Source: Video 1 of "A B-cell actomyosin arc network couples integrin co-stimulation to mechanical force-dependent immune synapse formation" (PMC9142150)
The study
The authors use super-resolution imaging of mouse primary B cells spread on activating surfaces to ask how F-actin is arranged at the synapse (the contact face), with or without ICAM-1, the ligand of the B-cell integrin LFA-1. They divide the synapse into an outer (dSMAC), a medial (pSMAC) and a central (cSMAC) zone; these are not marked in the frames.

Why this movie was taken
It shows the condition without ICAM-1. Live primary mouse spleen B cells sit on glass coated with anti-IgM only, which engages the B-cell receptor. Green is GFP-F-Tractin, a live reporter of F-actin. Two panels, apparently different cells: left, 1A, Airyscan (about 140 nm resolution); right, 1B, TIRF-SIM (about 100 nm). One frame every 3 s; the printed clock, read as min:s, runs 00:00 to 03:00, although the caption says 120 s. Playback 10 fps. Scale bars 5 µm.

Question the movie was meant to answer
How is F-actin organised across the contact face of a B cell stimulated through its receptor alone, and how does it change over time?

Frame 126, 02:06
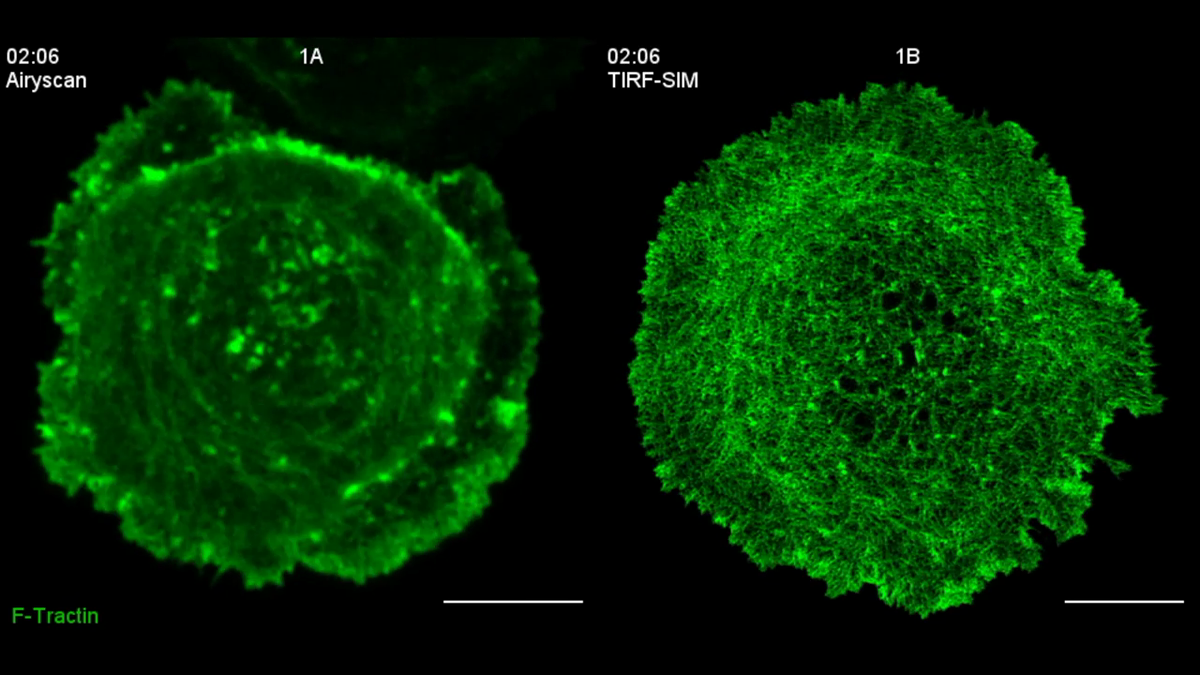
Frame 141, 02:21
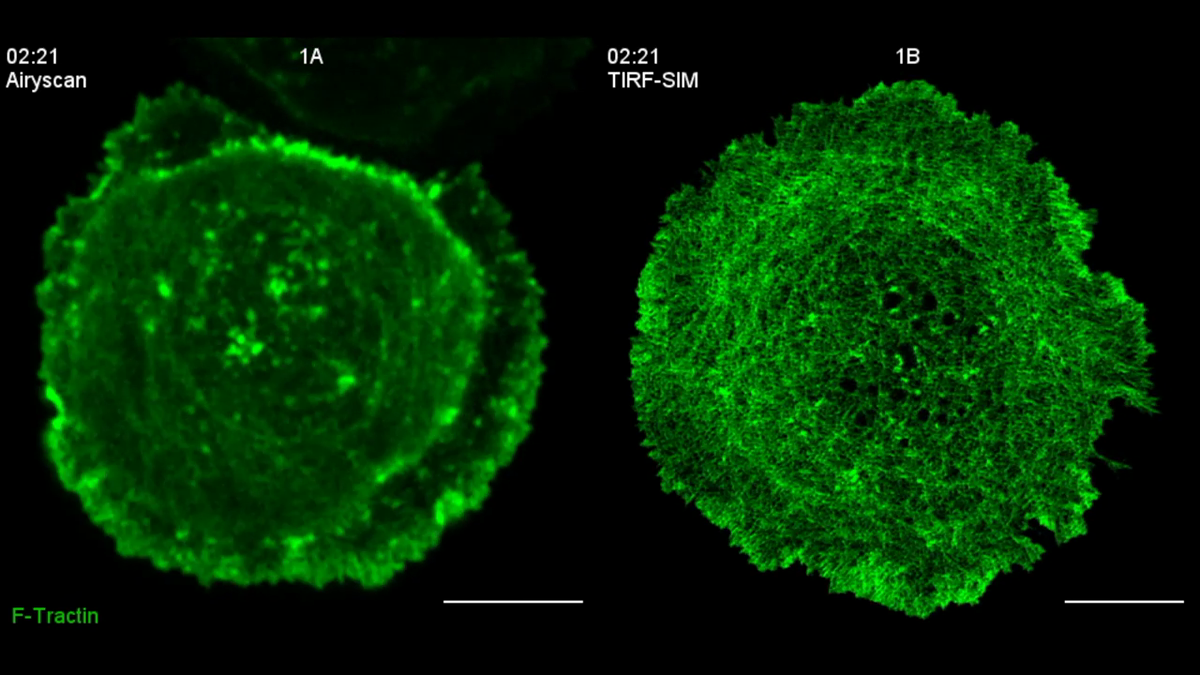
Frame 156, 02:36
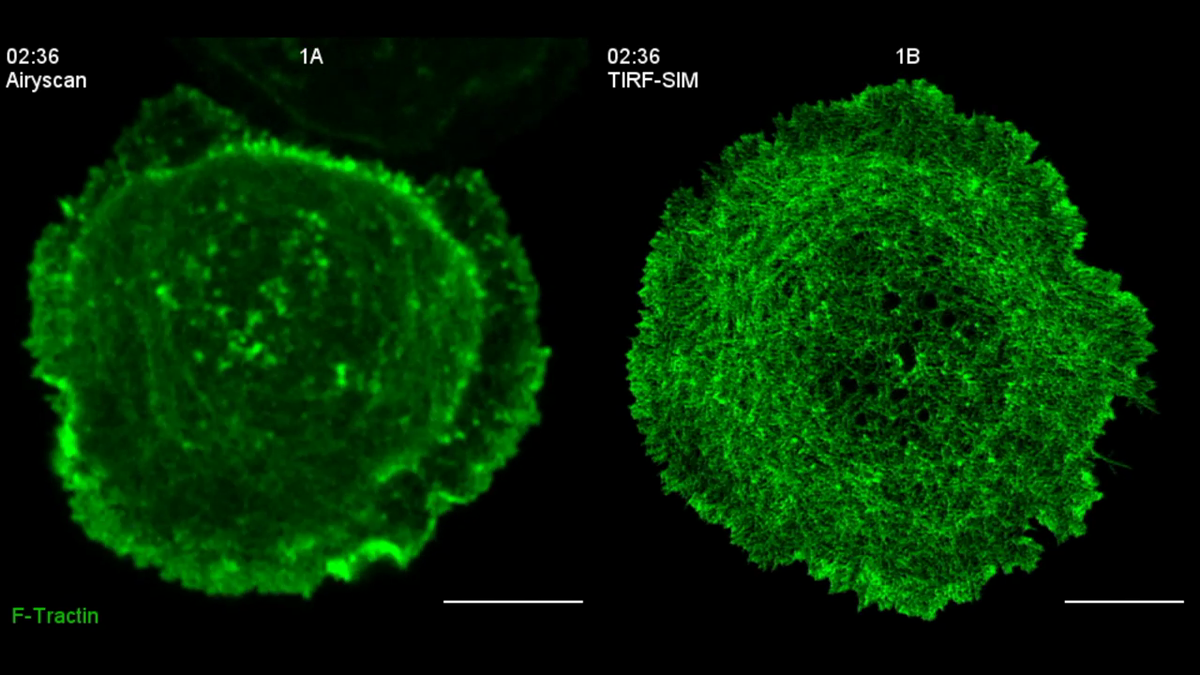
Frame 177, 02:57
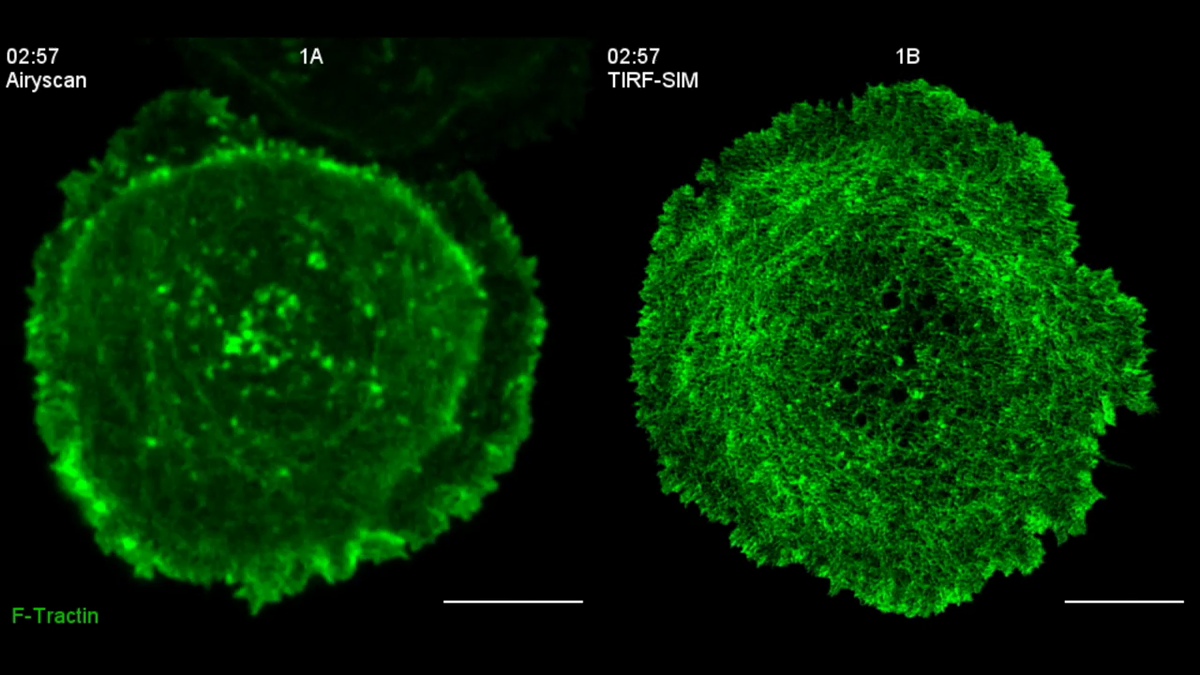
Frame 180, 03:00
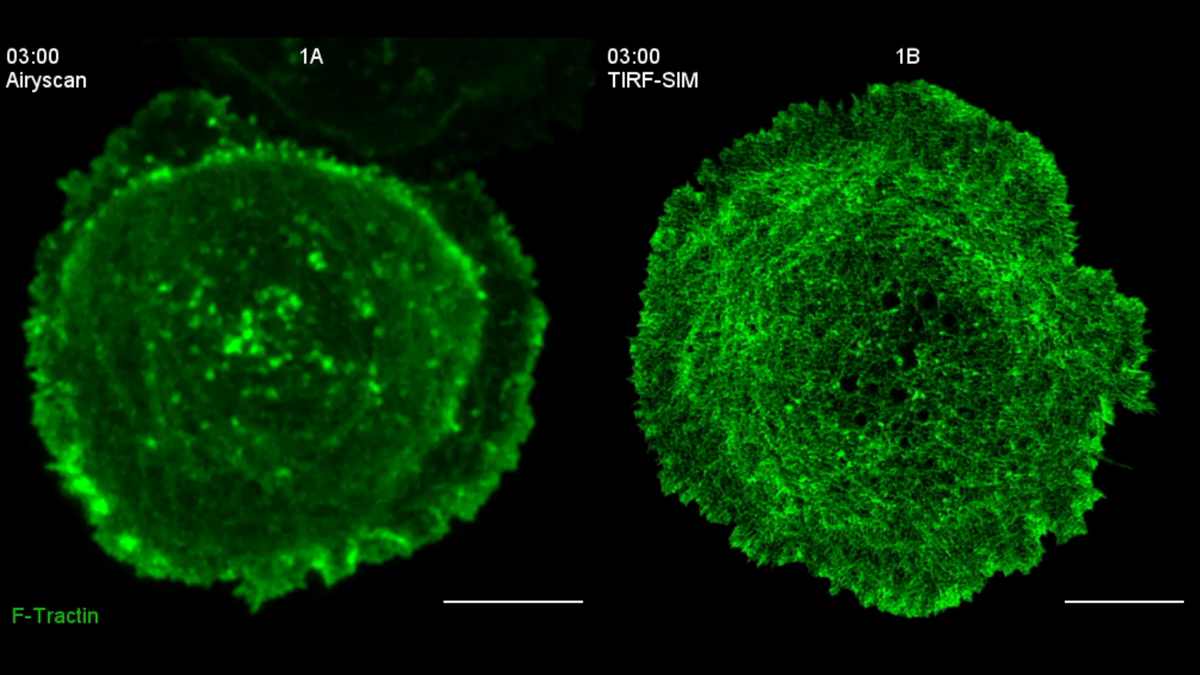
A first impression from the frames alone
A compacted-edge state appears to travel sideways along the margin, twice in the same direction on one flank. Seen: dense F-actin rim starts just below the side notch at about 02:18-02:24. The brightest part is then found progressively farther along the margin toward the lower pole at 02:36, 02:48 and 03:00, while the edge it leaves goes back to a diffuse fringe. By eye against the scale bar this is about 4 µm in 40 s, several times faster than the inward flow of about 0.5 µm/min in this cell's fringe. The same flank shows a similar, shorter shift between 00:00 and 00:36, when the dense patch moves from the side margin to the lower step. The notes treated these as separate local stalls. Inference: the stall may be a laterally propagating state (a travelling switch in Rac-Arp2/3 activity, membrane tension or myosin) rather than independent local events. Established: lateral protrusion-retraction waves occur in other spreading cells. Two episodes in one cell cannot exclude coincidence.

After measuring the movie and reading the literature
Bright actin shifts along one B cell's edge
In one B cell spread on antibody-coated glass, bright actin at the left edge shifted sideways twice in the same direction, but shifts elsewhere in that cell go both ways equally often and one large edge retraction appeared to sweep the opposite way, so a one-way travelling switch is not supported.

A B cell spread on anti-IgM pushes out a thin rim of branched actin. The first reader saw a dense, stalled piece of rim move along the left flank, twice in one direction, and proposed a travelling switch.

The shifts are there, 2 of 2 episodes in this one cell. The crest moves 3.1 um at 0-36 s and 2.7 um at 138-180 s, from the left side toward the bottom, at nearly 5 um/min, in a steady frame. Actin on that flank moves sideways at only 0.2 um/min, the other way, so a pattern moves, not material. The second episode is a pause and a hop between two sites.

A one-way travelling switch is not supported. Steady crest shifts in this cell are 6/6 or 15/16 by direction, depending on rim width, and only the wider rim exceeds a shuffled null. None of four other primary-cell panels has a preferred direction. Correlation tests confined to the flank do not establish travel. Two episodes can be coincidence.

The edge map also holds one large retraction, which the reader did not list. Between about 87 and 108 s it passes from the lower right, round the bottom, to the lower left, opposite to the flank shifts, at about 35-45 um/min. None of 100 shuffled maps matches it, but that null is lenient, the peak times contain a plateau and a reversal, and the whole-margin test is not significant, so several patches retracting in order remain possible. It is one event in one cell; the same test was not run on the other cells. One of two A20 panels, Video 4, shows one-way edge travel at a similar speed, with ICAM-1.

The cause is untested. Rim brightening tends to precede retraction by 6-12 s, weakly (r about -0.2), so I do not claim that retraction compacts the rim. Crest sites retract early in each episode and later stand still or advance. One actin channel in one plane cannot separate denser network from a fold leaving focus, nor name Rac, tension or myosin.

The paper calls the rim highly dynamic and, in what I read, measures only radial flow. Figure 1-figure supplement 1 was not opened; its caption concerns filament alignment. The nearest paper I opened, PMC3914813, reviews lateral edge waves and bulges moving either way in many spreading cells. What is left as new is the place: one primary B cell without integrin ligand. A scale-bar mismatch could lower all speeds by about a third. Edge maps from many cells, with a membrane marker, would decide it.

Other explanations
1. Independent local stalls that happen in order (0.5 for the flank). For: episode 2 hops between sites; directions are balanced; thin-rim count within the null; only 2 events. Against: ordered site peaks; the wide-rim count beats the null. The same rival applies to the retraction: its peak times have a plateau and a reversal, and shuffling 20-degree blocks breaks real wide retractions, so that null is lenient.
2. Actin or a fold carried sideways (0.1). For: dense patches look like folded edge; at the bottom, flow and crest agree in sign. Against: flow is 0.2-0.6 um/min against about 5.
3. Drift, rotation, splice or display (0.03). Against: measured drift and rotation negligible; changes are local.
4. Ruffling or lifting out of the Airyscan section (0.25; may coexist with any of these). Not testable with one channel and one plane.

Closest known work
Nearest opened: PMC3914813 (passages). It reviews lateral waves around the circumference of many spreading cells (citing Doebereiner 2006, not opened) and bulges that split and travel laterally in different directions (citing Machacek and Danuser, not opened), and gives an excitable branched-actin model. Same: lateral edge events in either direction. Left as new: only the place, one primary B cell on anti-IgM without ICAM-1.
PMC12936205 (opened, passages): T-cell synapse actin waves that move outward, radially; differs in direction and cell type.
Abstracts only: PMC3305346 (Dictyostelium curvature waves, about 35 um/min), PMC7380942 (Rho GTPase waves at cell edges), PMC5762918 (travelling cortical waves in immune cells), PMC10715734 (B-cell contraction and actin foci), PMC10705906 (WAVE2 at the B-cell peripheral ring). Eight searches of titles and abstracts found no paper on lateral edge waves at a B-cell synapse; this does not show there is none.

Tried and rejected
Preferred direction: rejected, balanced here and in 4 of 4 other primary panels. Sliding actin on the flank: rejected. Drift and rotation: rejected. Threshold artefact for the retraction: rejected over five edge definitions. 'Retraction causes the bright rim': rejected as stated, since brightening leads.
Tests against travel: whole-margin edge-velocity correlation p 0.13 clockwise, 0.25 anticlockwise; flank p 0.38, 0.23; only the bottom sector is significant, clockwise (0 of 40); rim correlations mostly no better than stationary and at the slowest scanned speed. The window scan recovered episode 1 but not episode 2.
Sensitivity: one strong implanted anticlockwise wave gave 14 anticlockwise hits against 6 clockwise; the time-reversed movie without implant gave 8/6 at the same cut. Weak waves could be missed. The top of the cell (about 230-360 deg) was left out for dim lobes and segmentation jumps. Video 4's first frames, with photoconversion brightening, were dropped.

